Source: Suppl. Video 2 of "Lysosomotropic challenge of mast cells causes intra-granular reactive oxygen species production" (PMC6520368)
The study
The authors treat cultured mouse bone marrow-derived mast cells with mefloquine, an anti-malaria drug that acts on acidic, lysosome-like compartments, and ask how the secretory granules take part in the cells' response. One tool is mast cells lacking serglycin, a proteoglycan found only in the secretory granules of these cells.

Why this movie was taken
To follow cell death markers live in two genotypes given the same drug. Top panel: wild type (WT). Bottom panel: serglycin-deficient (SG-/-, labelled SG). Green is Annexin V, which binds phosphatidylserine exposed on the cell surface; red is DRAQ7, a DNA dye that enters cells whose membrane has become permeable. Cells were anchored to a glass-bottom dish, stained, given 20 μM mefloquine and imaged live at 37°C with a 40x air objective. The printed clock gives time after mefloquine addition (hh:mm), from 00:00 to 07:52. Scale bar 50 µm.

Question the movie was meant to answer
How do Annexin V and DRAQ7 staining change over time after mefloquine in each genotype, and do the two genotypes differ?

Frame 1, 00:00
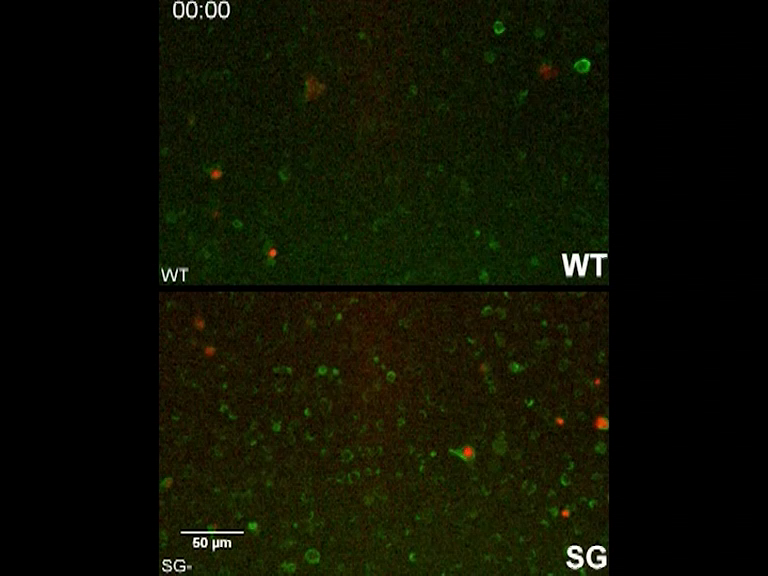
Bone marrow-derived mast cells are packed with acidic secretory granules related to lysosomes. In these granules the anionic chains of serglycin normally hold positively charged proteases and amines in dense store. Mefloquine, a weakly basic, membrane-active drug, is expected to accumulate there and damage the granule membrane, which could spill proteases into the cytosol. Mast cells lacking serglycin fail to package most of these proteases, including granzyme B (PMC8630627), so comparing the genotypes asks whether granule contents help drive death. Healthy cells keep phosphatidylserine on the inner leaflet and exclude DRAQ7, so they should be nearly invisible here.

At drug addition, most cells in both genotypes probably still have intact membranes, as only a handful of nuclei per field bind DRAQ7. These cells were already permeable, probably from culture or handling, since the drug has had no time to act. One serglycin-deficient cell has a DRAQ7-filled nucleus inside an Annexin V-labelled membrane with a drawn-out tail, as expected of a dead cell. A few wild-type cells carry clear Annexin V rims. The serglycin-deficient field holds over a hundred faint Annexin V-labelled spots and arcs, about three times as many as wild type. Most are only about 5 µm across, smaller than a mast cell, so they are probably fragments, vesicles or small patches of membrane near the glass rather than whole exposed cells. With unlabelled cells unseen, fractions cannot be judged, so each genotype should be compared with its own start.

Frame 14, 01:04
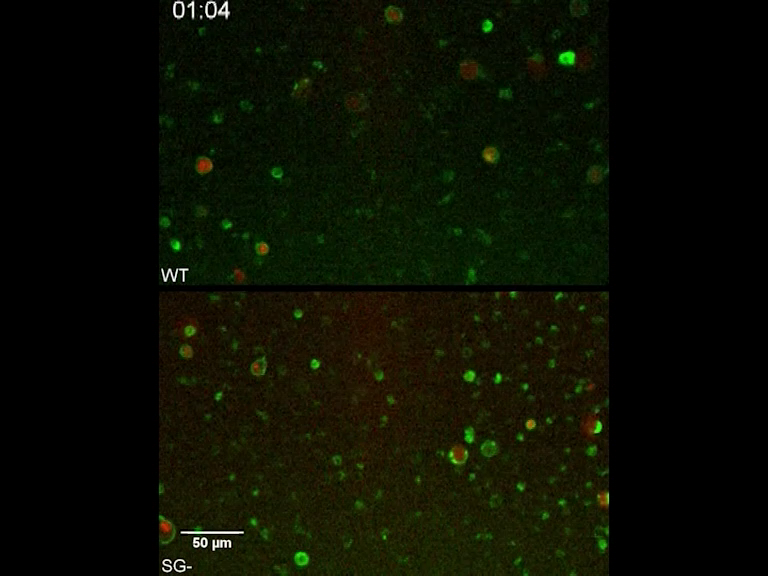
Within the first hour, mefloquine-treated wild-type cells begin to lose their membrane barrier. From about 00:40 roughly half a dozen previously unmarked wild-type cells take up DRAQ7, most of them between 00:48 and 01:04. The serglycin-deficient field gains only about two. This hints that granule contents speed death, but the counts are small and drifting cells cross the field edges.

The clearest new wild-type cell shows faint Annexin V at 00:32, when DRAQ7 is at most marginal, then a DRAQ7-filled nucleus at 00:40, after which its Annexin V strengthens. Any exposure phase therefore lasts minutes at most, and rapid permeabilisation giving Annexin V access to the inner leaflet would look much the same. By contrast, two wild-type cells Annexin V-positive from the start bind about twice as much of it by 01:04 yet still exclude DRAQ7, and two rounded, cell-sized mutant bodies do the same. Phosphatidylserine can thus be exposed for an hour without leakage in both genotypes, although these cells were already marked when the drug arrived.

The tailed serglycin-deficient cell rounds up within about 8 minutes, its DRAQ7-filled nucleus dimmer and broader, probably swelling or shifting focus.

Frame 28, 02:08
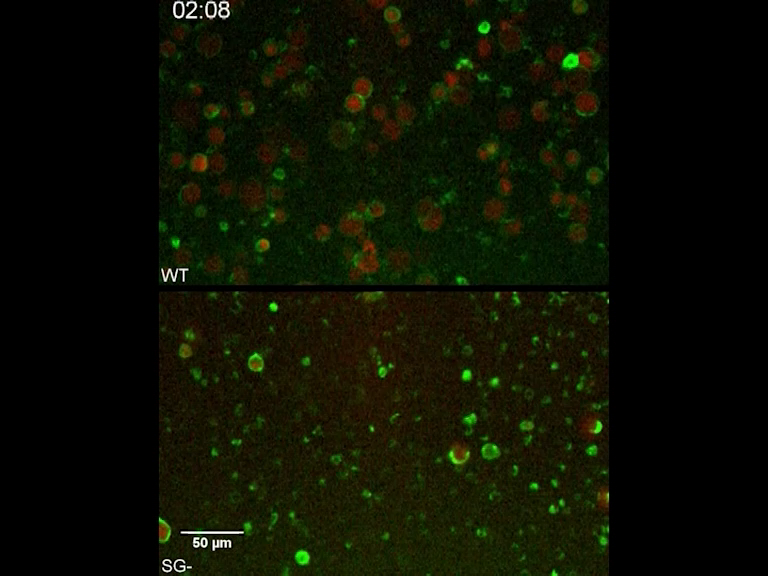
Wild-type cells now lose their membrane barrier en masse, while the serglycin-deficient field barely changes. DRAQ7-positive wild-type cells rise from roughly a dozen at 01:04 to about 70 by 02:08, against fewer than ten in the mutant field. Each cell typically fills with DRAQ7 within one or two 8-minute intervals, but at its own time, which suggests that cells reach a lethal threshold of damage asynchronously. Serglycin-dependent granule contents, probably proteases leaking into the cytosol, are a plausible driver. Oxidants are another: in the study's companion movie an oxidant signal builds up in the acidic granules of a mast cell within an hour of mefloquine, and in human lung mast cells an oxidant scavenger blocks the death (PMC5711769). These death markers report neither. Lower drug uptake or fewer cells in the mutant field could also contribute.

Most newly permeable wild-type cells had no visible Annexin V beforehand. They take up DRAQ7 first or together with thin, faint rims that keep developing for about half an hour afterwards, favouring necrosis-like permeabilisation over classical apoptosis. Two strongly Annexin V-positive wild-type cells still exclude DRAQ7.

The formerly tailed serglycin-deficient cell, already dead, binds more Annexin V, but its rim now stands open on one side with DRAQ7 spread toward the gap, so its membrane has probably torn.

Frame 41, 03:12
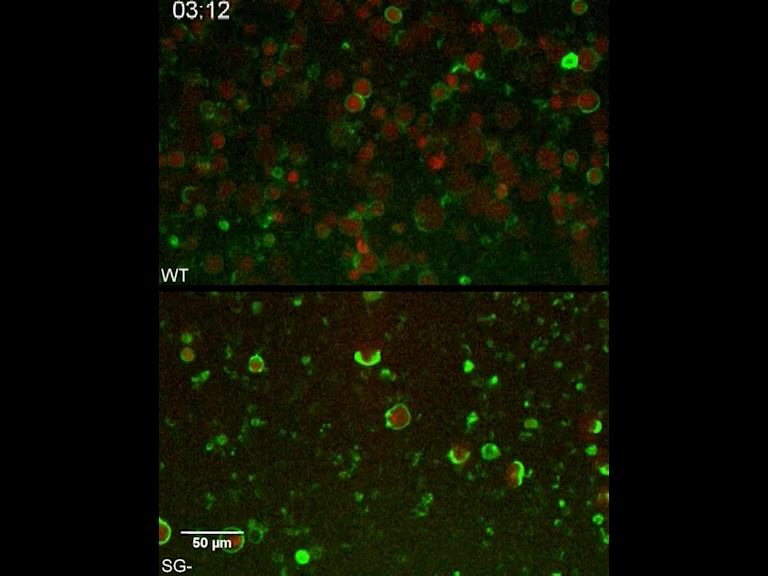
Serglycin-deficient cells now begin to lose their membrane barrier too, so the mutation appears to delay or reduce death rather than prevent it. About four new DRAQ7-positive cells appear there after roughly 02:30. One forms a faint Annexin V rim by 02:48 while still excluding DRAQ7, leaks by 02:56 and has a DRAQ7-filled nucleus and thicker rim by 03:04. Another shows a complete rim and DRAQ7 together at 02:48. Phosphatidylserine exposure can therefore precede permeability, but only by minutes, which fits rapid membrane failure better than prolonged apoptosis.

Some of these cells then burst open. The uppermost one has a nearly closed rim around DRAQ7 at 02:32; within 8 to 16 minutes the rim opens on one side, and by 03:12 it has flattened into a wide, bright cup while its DRAQ7 signal falls by more than half. The cell whose rim was complete at 02:48 has collapsed into a bright strip beside its DRAQ7 by 03:04. These crescents are probably torn membrane curling back as chromatin spreads or leaves. Two rounded mutant cells remain Annexin V-positive without DRAQ7.

Wild-type cells keep taking up DRAQ7, but more slowly, reaching about 80, some with little Annexin V, and remain far more numerous among the permeable cells. This still fits granule contents accelerating death, with a slower serglycin-independent route probably operating in mutants.

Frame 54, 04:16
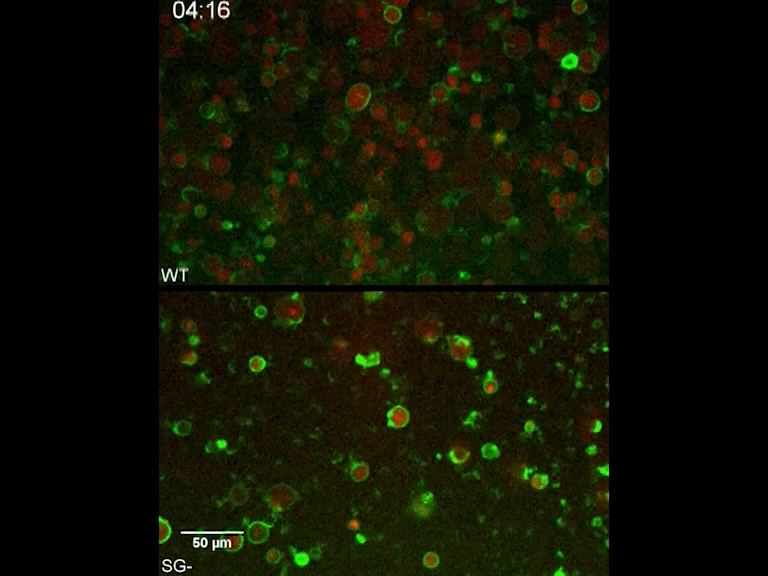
Membrane failure now spreads through the serglycin-deficient cells: roughly fifteen more become visibly DRAQ7-positive, mostly after 03:36, while the wild-type field seems to have paused near 80 to 85 permeable cells. The genotype difference therefore looks increasingly like a delay, with serglycin-dependent contents probably speeding a death the drug can cause without them.

Mutant cells do not follow one marker order. One, beside a small Annexin V arc, shows patchy DRAQ7 by 03:36 and gains an Annexin V cap by 03:52; another has a faint rim before its DRAQ7 signal strengthens and becomes compact, suggesting chromatin condensation. Both orders fit permeabilisation closely coupled to phosphatidylserine accessibility. Two rounded Annexin V-positive mutant cells still exclude DRAQ7, so exposure need not lead quickly to leakage.

The burst uppermost cell folds from a cup into a compact Annexin V patch as its last DRAQ7 fades, so its membrane is collapsing after its contents have dispersed.

Two touching, dead wild-type cells become one larger oval body between 03:52 and 04:00. The pair, about 30 by 17 µm overall, turns into a smoother oval of about 25 by 19 µm, the double wall between them disappears, and their combined DRAQ7 signal is unchanged. This favours fusion of the two damaged membranes into one corpse over one cell sliding across the other.

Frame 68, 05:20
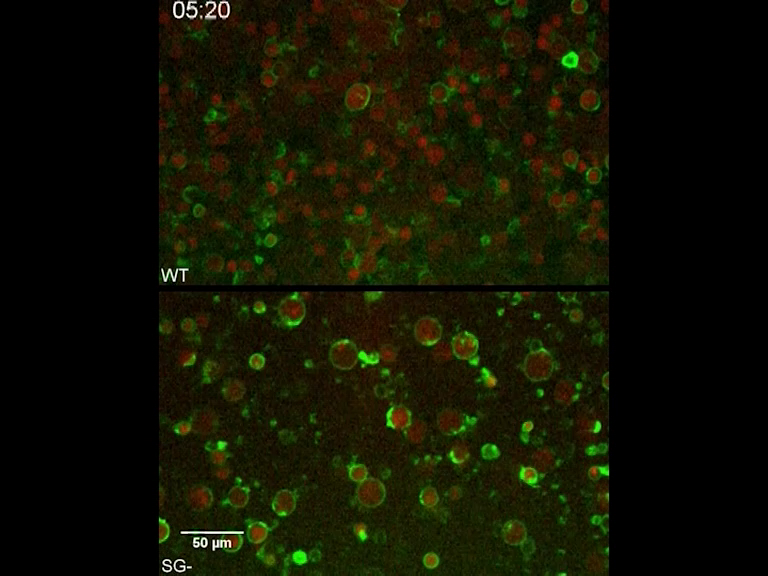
The serglycin-deficient cells are now losing their membrane barrier in a wave of their own, with roughly twenty-five newly DRAQ7-positive cells since 04:16, to about 50. Wild-type cells change little until about 05:04, then start to gain again, by roughly fifteen. The mutant wave strengthens the reading that serglycin loss delays killing rather than preventing it, presumably because mefloquine can also damage cells without serglycin-dependent contents.

The clearest new mutant cells become permeable first. Broad, diffuse DRAQ7 appears by about 04:24 to 04:40, then thin Annexin V rims become distinct over the next 8 to 16 minutes. Several such cells are over 20 µm wide, and a few carry rimmed blebs, suggesting swelling, necrosis-like rupture that opens inner-leaflet phosphatidylserine to Annexin V. Some could instead be permeable cells settling into focus, which would also delay a visible rim.

Other mutant cells differ: one with an earlier Annexin V rim now contains compact DRAQ7, while two rounded Annexin V-positive cells still exclude it. Several recent DRAQ7-positive cells have no clear rim yet.

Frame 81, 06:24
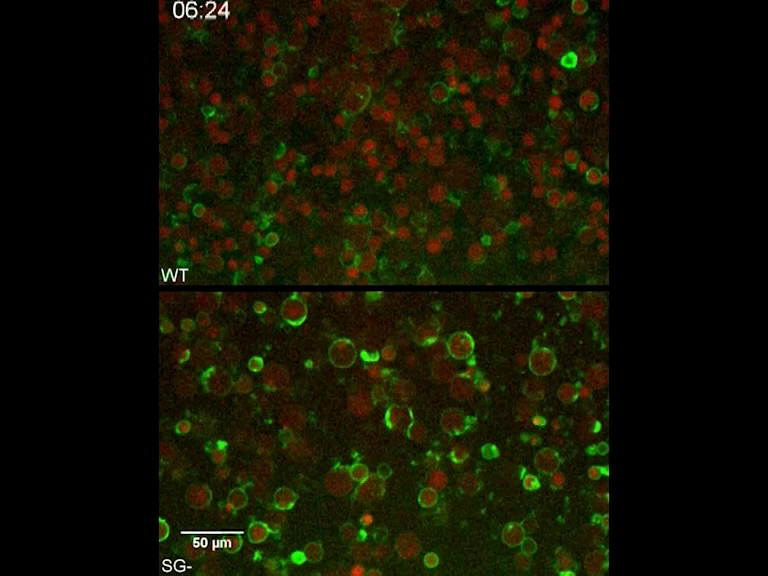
Both genotypes now lose membrane barriers at similar rates. Roughly twenty-five more serglycin-deficient cells become DRAQ7-positive since 05:20, to about 80, but wild-type cells gain about as many, to about 130, so the mutant is not closing the gap in numbers. The new wild-type signals are mostly compact nuclei that brighten over tens of minutes, unlike the abrupt filling of the first wave. They may be late-dying cells whose chromatin condenses, or dead cells settling into the imaged plane; steady Annexin V-labelled cells keep their size and sharpness, so the plane itself has probably not drifted.

In mutant cells, broad, diffuse DRAQ7 again often comes first: one cell already permeable at 05:20 gains a clear Annexin V rim only around 05:52 to 06:00, while several newer ones still lack one. This supports permeabilisation exposing inner-leaflet phosphatidylserine, although settling could contribute.

Cells that died earlier are now breaking down. One mutant cell with a compact DRAQ7-filled nucleus broadens and dims as its Annexin V separates into opposing crescents, and another keeps its rim while its DRAQ7 fades. The large oval wild-type body also loses much of its DRAQ7 from about 05:52. Chromatin is probably dispersing or leaking from ruptured cells. Two rounded, Annexin V-positive mutant cells still exclude DRAQ7.

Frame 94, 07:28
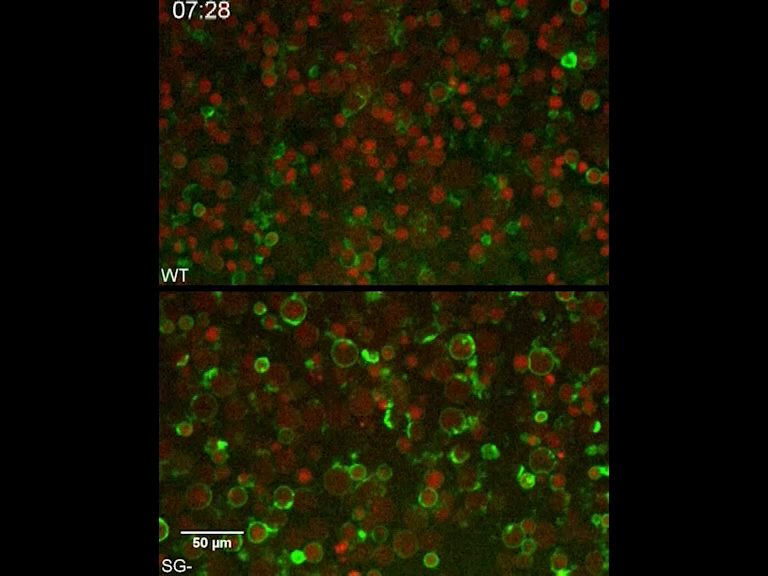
Cells of both genotypes are still becoming DRAQ7-positive, at a similar and slowing pace, while those that died earlier fall apart. The serglycin-deficient field gains roughly fifteen to twenty, many with small, compact nuclei, and the wild-type field about fifteen, also compact. One mutant nucleus, beside a large rimmed cell, is clear by 06:40 yet has no distinct Annexin V rim at 07:28, so the 8 to 16 minute lag noted earlier is not general, unless its membrane lies out of focus. Other broad, already permeable mutant cells gain only thin rims now, again favouring leakage before Annexin V binding.

The mutant cell with opposing crescents loses its DRAQ7-filled body by about 07:04, leaving separate Annexin V-bound strips. Another upper mutant cell, which had leaked by 04:16 and later thickened along one side, similarly loses its DRAQ7 and leaves a flat Annexin V-bound strand after 06:48. The membranes have probably torn and chromatin dispersed. The large oval wild-type body also loses much of its rim.

Two rounded mutant cells and one strongly Annexin V-positive wild-type cell still exclude DRAQ7.

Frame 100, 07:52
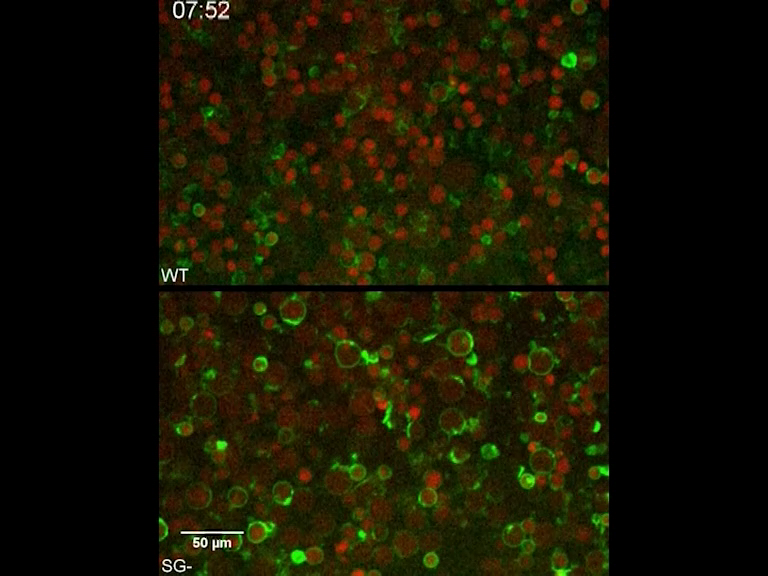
By the end of the recording, the corpses of both populations are breaking down more visibly than new cells are dying. The wild-type field barely changes, at about 150 DRAQ7-positive nuclei, apart from a few torn Annexin V-bound membranes fading, consistent with a nearly completed wave. The serglycin-deficient field, at about 100, gains only a few nuclei, so its slower wave is still trickling on.

One broad mutant cell already holding diffuse DRAQ7 gains an Annexin V crescent along one edge by about 07:44, again placing leakage before visible binding. Nearby Annexin V-bound fragments thin out, probably as membrane debris disperses. Two rounded mutant cells and one strongly Annexin V-positive wild-type cell still exclude DRAQ7, so a minority apparently retain a barrier despite exposed phosphatidylserine.

Overall, both genotypes show largely necrosis-like permeabilisation, delayed by hours without serglycin. Granule contents probably accelerate killing, but unlabelled cells are unseen, so final death fractions cannot be compared.

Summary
Mast cell granules are acidic, so the weak base mefloquine should accumulate there and damage them; serglycin retains the proteases that could then spill into the cytosol. This movie does not show granules, only the resulting membrane failure. At 00:00 few cells bind DRAQ7 in either genotype. Wild-type cells begin to leak from about 00:40, and about 70 are DRAQ7-positive by 02:08, when serglycin-deficient cells have barely changed. Wild-type numbers then pause near 80 to 90 and rise again after about 05:04. Mutant cells start leaking after about 02:30, increase from 03:36 and keep accumulating. By 07:52 about 150 wild-type and 100 mutant nuclei are visible.

In most cells followed, DRAQ7 fills the cell within an interval or two and the Annexin V rim grows with it or over the next half hour, in both genotypes. This fits necrosis-like rupture giving Annexin V access to inner-leaflet phosphatidylserine. A minority bind Annexin V first, by minutes. In flow cytometry, by contrast, the same cell type given 20 μM mefloquine for 24 h was mostly Annexin V-positive and DRAQ7-negative (PMC5711769); the movie cannot say why. Later, rims open into cups and strips and some nuclei fade. Serglycin-dependent contents probably accelerate a death that mefloquine can also cause without them. Leaked proteases are one candidate, since serglycin-deficient mast cells resist another granule-rupturing agent (PMC8630627); oxidants, which build up in granules in the companion movie, are another.

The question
DRAQ7 staining rises in both genotypes, but it starts about two hours later without serglycin, and the mutant field reaches 50 permeable cells about three and a half hours after wild type (about 05:16 against 01:48). The contrast is largest at 02:08 (about 70 against fewer than 10). It is still clear at 04:16 (85 against 28) and is only partly narrowed at 06:24 (130 against 80) and 07:52. Annexin V differs in the other direction: small labelled objects are commoner in the mutant from 00:00, and permeable mutant cells carry more conspicuous rims, whereas wild-type rims are thin and faint.

The movie answers the question partly. The delay in permeabilisation is clear in these fields. Final death fractions, the size of the Annexin V difference and the cause are not, because unlabelled cells are unseen, cells may settle into view, each genotype has one field and no untreated control is shown.

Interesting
1. Dead cells bind Annexin V differently by genotype. With similar numbers of permeable cells, a bright rim around over half the circumference marks about 45% in the mutant (76 cells, 06:08) but 12% in wild type (68 cells, 02:08). Nuclear breadth does not differ then: about half are broad in each, and compact nuclei dominate later in both. Released proteases might strip or shed membrane in wild type; separate staining or display scaling could also explain it. Confident of the difference in these fields, unsure of the cause. Test with protease inhibitors, a membrane dye and calibrated imaging.

2. One strongly Annexin V-positive wild-type cell and two rounded mutant cells exclude DRAQ7 to 07:52 although their Annexin V rose in the first hours. At 11 to 14 µm they are cell-sized, so they could be stalled apoptotic cells, or large anucleate bodies with no DNA to stain. Confident of the persistence, not the identity. Test with a permeant DNA dye, a caspase reporter and late detergent.

3. Two touching dead wild-type cells become one oval body between 03:52 and 04:00. The pair shortens from about 30 to 25 µm and widens from 17 to 19 µm, the wall between them disappears and total DRAQ7 is conserved, as expected if damaged membranes fuse. Moderately confident. Test by mixing differently labelled cells and imaging in three dimensions.

